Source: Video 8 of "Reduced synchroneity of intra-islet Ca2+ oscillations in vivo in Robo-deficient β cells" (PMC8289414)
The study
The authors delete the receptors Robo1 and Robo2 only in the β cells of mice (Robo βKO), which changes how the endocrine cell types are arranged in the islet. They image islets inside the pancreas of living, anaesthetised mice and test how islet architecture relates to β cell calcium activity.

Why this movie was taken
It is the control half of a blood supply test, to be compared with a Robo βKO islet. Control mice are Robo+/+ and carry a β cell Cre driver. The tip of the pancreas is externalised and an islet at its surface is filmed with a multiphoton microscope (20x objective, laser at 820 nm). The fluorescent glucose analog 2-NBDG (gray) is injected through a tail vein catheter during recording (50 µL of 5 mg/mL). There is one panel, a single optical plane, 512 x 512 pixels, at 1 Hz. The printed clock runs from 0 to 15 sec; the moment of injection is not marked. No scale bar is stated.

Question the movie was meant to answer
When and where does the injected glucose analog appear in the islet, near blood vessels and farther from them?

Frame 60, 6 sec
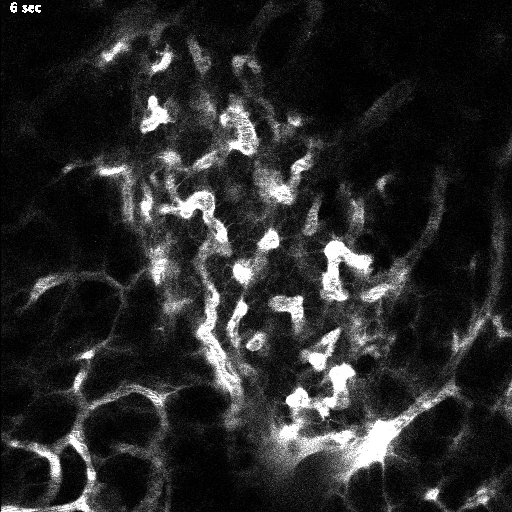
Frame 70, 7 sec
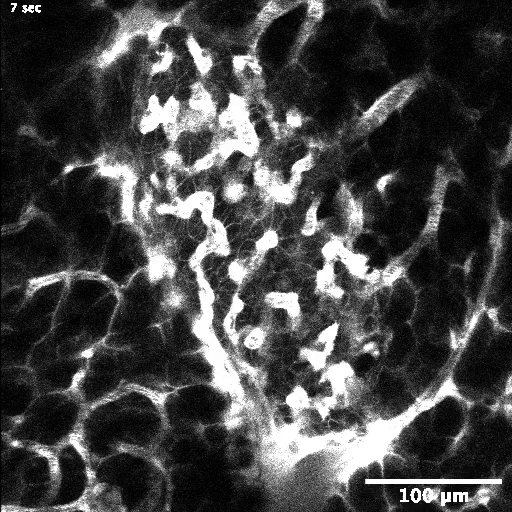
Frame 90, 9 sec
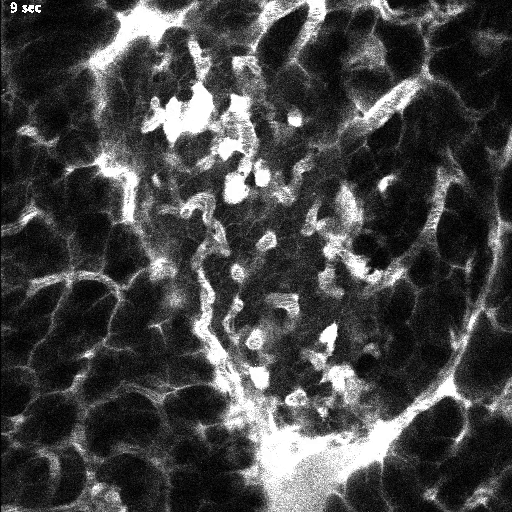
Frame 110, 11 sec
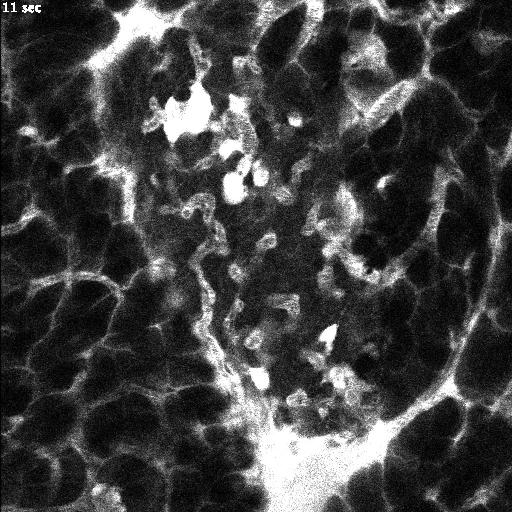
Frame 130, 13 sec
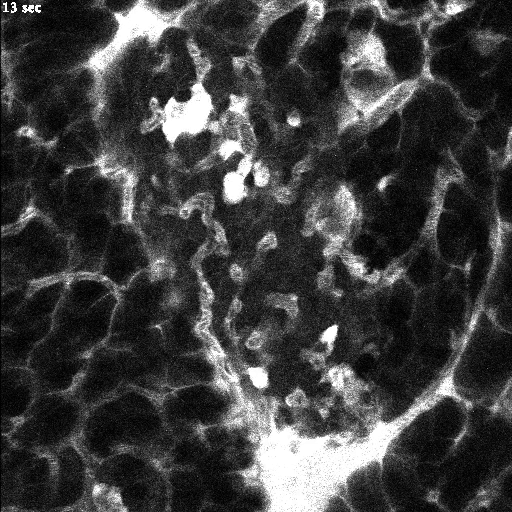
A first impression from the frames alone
A few cell-sized islet bodies fill after their neighbouring capillaries, then hold 2-NBDG while plasma and the intercellular mesh clear. Seen: the polygonal body is not distinct at 6-7 sec, appears at 8 sec and is saturated from 9 to 15 sec. The cluster closes up from separate bright segments at 6-7 sec into one saturated mass by 8-9 sec. Nearby capillaries and the mesh dim over the same period. Inference: stalled plasma or a simply leaky dead cell explains this poorly, because a small tracer should wash back out through fenestrae or a broken membrane as the surroundings clear. Retention points to binding (NBD dyes can fluoresce more in hydrophobic or protein-rich surroundings), active trapping by a minority of cells, or a closed pocket. If these are living cells, islet cells differ greatly in how much glucose analog they hold within seconds. If damaged, they are an artefact that any 2-NBDG uptake measure must exclude. Clipping hides whether they lose some signal slowly.

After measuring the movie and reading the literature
A few islet spots fill late, stay bright
When a fluorescent glucose look-alike was injected into a living mouse, four of eight persistently bright spots in one islet filled about a second after most nearby blood vessels, and all eight stayed at maximum brightness while the vessels dimmed; whether they are damaged cells, closed-off pockets of dye or living cells that trap it was not tested.

The movie follows a bolus of 2-NBDG through one control islet. The first reader saw bodies that fill after the vessels and then hold the dye. The pixels bear this out, with a narrower count. Eight spots within the islet stay saturated from 9 to 15 s. Four of eight, the cluster, two round bodies and the polygon, reach half of display white at 6.5-7.0 s, later than 34 pooled vessel segments at 5.2-6.3 s. The other four fill with the vessels. The lag is about one frame, and tissue jitter is at most about 2 pixels. Plasma meanwhile falls to about 0.4 of peak. The rims of the late bodies fall a little, so slow loss cannot be excluded, and ordinary parenchyma also keeps most of its much dimmer signal.

In the Robo bKO movie three of three bodies persist, but none fills beyond the vessels' range. So persistence repeats and does not need Robo; late filling is shown in one islet only.

The cause is untested: there is no dead-cell dye, impermeant tracer, endothelial label or unclipped image. My first model seemed to require binding or trapping. A broader check weakened that. At the measured capillary brightness an ordinary two-way leak fits badly, but if plasma is truly brighter, as it may be because red cells exclude dye, the leak is nearly adequate. A pocket that fills and then stops exchanging fits all six bodies tested. The first reader's claim that retention explains stalled plasma or leaky cells poorly is therefore too strong, although binding and a closed pocket, both on that reader's list, remain candidates. I favour damaged cells that bind dye (about 45 %), partly because isolated exocrine cells in both movies also fill, though more slowly. Stalled or closed pockets follow (about 33 %), then living trapping cells (about 14 %).

The paper asks when dye arrives, in pooled random regions. Figure 6E shows a still at which vessels are equally white; figure supplement 1 and the response figure do not show this experiment. No retrieved passage mentions such bodies. The nearest paper opened, PMC4705143, already describes unequal uptake of NBD-glucose and entry through damaged membranes in MIN6 spheroids. What remains new is their appearance, within seconds, in two islets in living mice. It is chiefly a caution: 2-NBDG measurements should mask such bodies and be made without clipping.

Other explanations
1. Stalled capillary segments or closed pockets holding near-peak plasma, about 33 %. FOR: a model that fills without binding and then stops exchanging at 6.5-8 s fits all six bodies tested (3 control, 3 KO) about as well as, or better than, binding (error 0.1-2.7); the round bodies join a vessel by necks; 4 of 8 control bodies and 3 of 3 KO bodies fill within the vessels' time range. AGAINST: needs exchange to stop just after filling in several places; a small tracer should cross fenestrae. Red-cell shadows cannot be judged under clipping. Preferred for the triangle and plate-bottom patch.
2. Living cells with fast uptake and trapping, about 14 %. FOR: ordinary parenchyma also retains dimmer signal; MIN6 spheroid cells vary in 2-NBDG uptake (PMC4705143). AGAINST: contrast of over 255 versus about 40 within 2 s; whole-cell filling also seen in exocrine tissue.
3. Macrophages or other non-endocrine cells, about 6 %: 1-2 s is too fast for endocytosis (established knowledge); not tested.
4. Focus shift, saturation or repeated frames alone, about 2 %: jitter is at most about 2 px and neighbours dim in the same frames. Out-of-plane drift was not measured directly.

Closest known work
Nearest, PMC4705143 (passages opened): MIN6 insulinoma spheroids. Same: unequal NBD-glucose uptake between cells and entry into membrane-damaged cells, with a warning that they can be misread. Differs: cell line, minutes of superfusion, no circulation; most leaky cells lost the dye by 4 min.
PMC7116014 (passages opened): 2-NBDG labelling of T cells is not sensitive to transporter inhibition. Same: label need not mean transport. Differs: T cells, flow cytometry.
PMC8142941 and PMC7985533 (opened by keyword): in vivo islet microcirculation and ZIMIR imaging; no retrieved passage on cells keeping a glucose analogue.
PMC7900340, PMC3799786, PMC8347119 (search openings only): U2OS cells, mouse tumours, mouse kidney.
Left as new: persistent bright bodies after a 2-NBDG bolus in two islets in vivo, in seconds. Not found in 8 searches of open titles and abstracts, which is weak evidence of absence.

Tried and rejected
Lateral shift: too small. Prior autofluorescence: absent. My first compartment fit seemed to exclude leak without binding, but it used a single plasma scale and a noise-based bound on clipped values; with lenient bounds and several scales the exclusion holds only at low plasma scales, so I withdraw it as a firm claim. All bright spots as one class: rejected, 4 of 8 are not late. Late filling as a feature of both genotypes: rejected, 0 of 3 in KO. Video 3 dextran: no useful test. Nuclear exclusion inside the bodies: not testable under clipping.

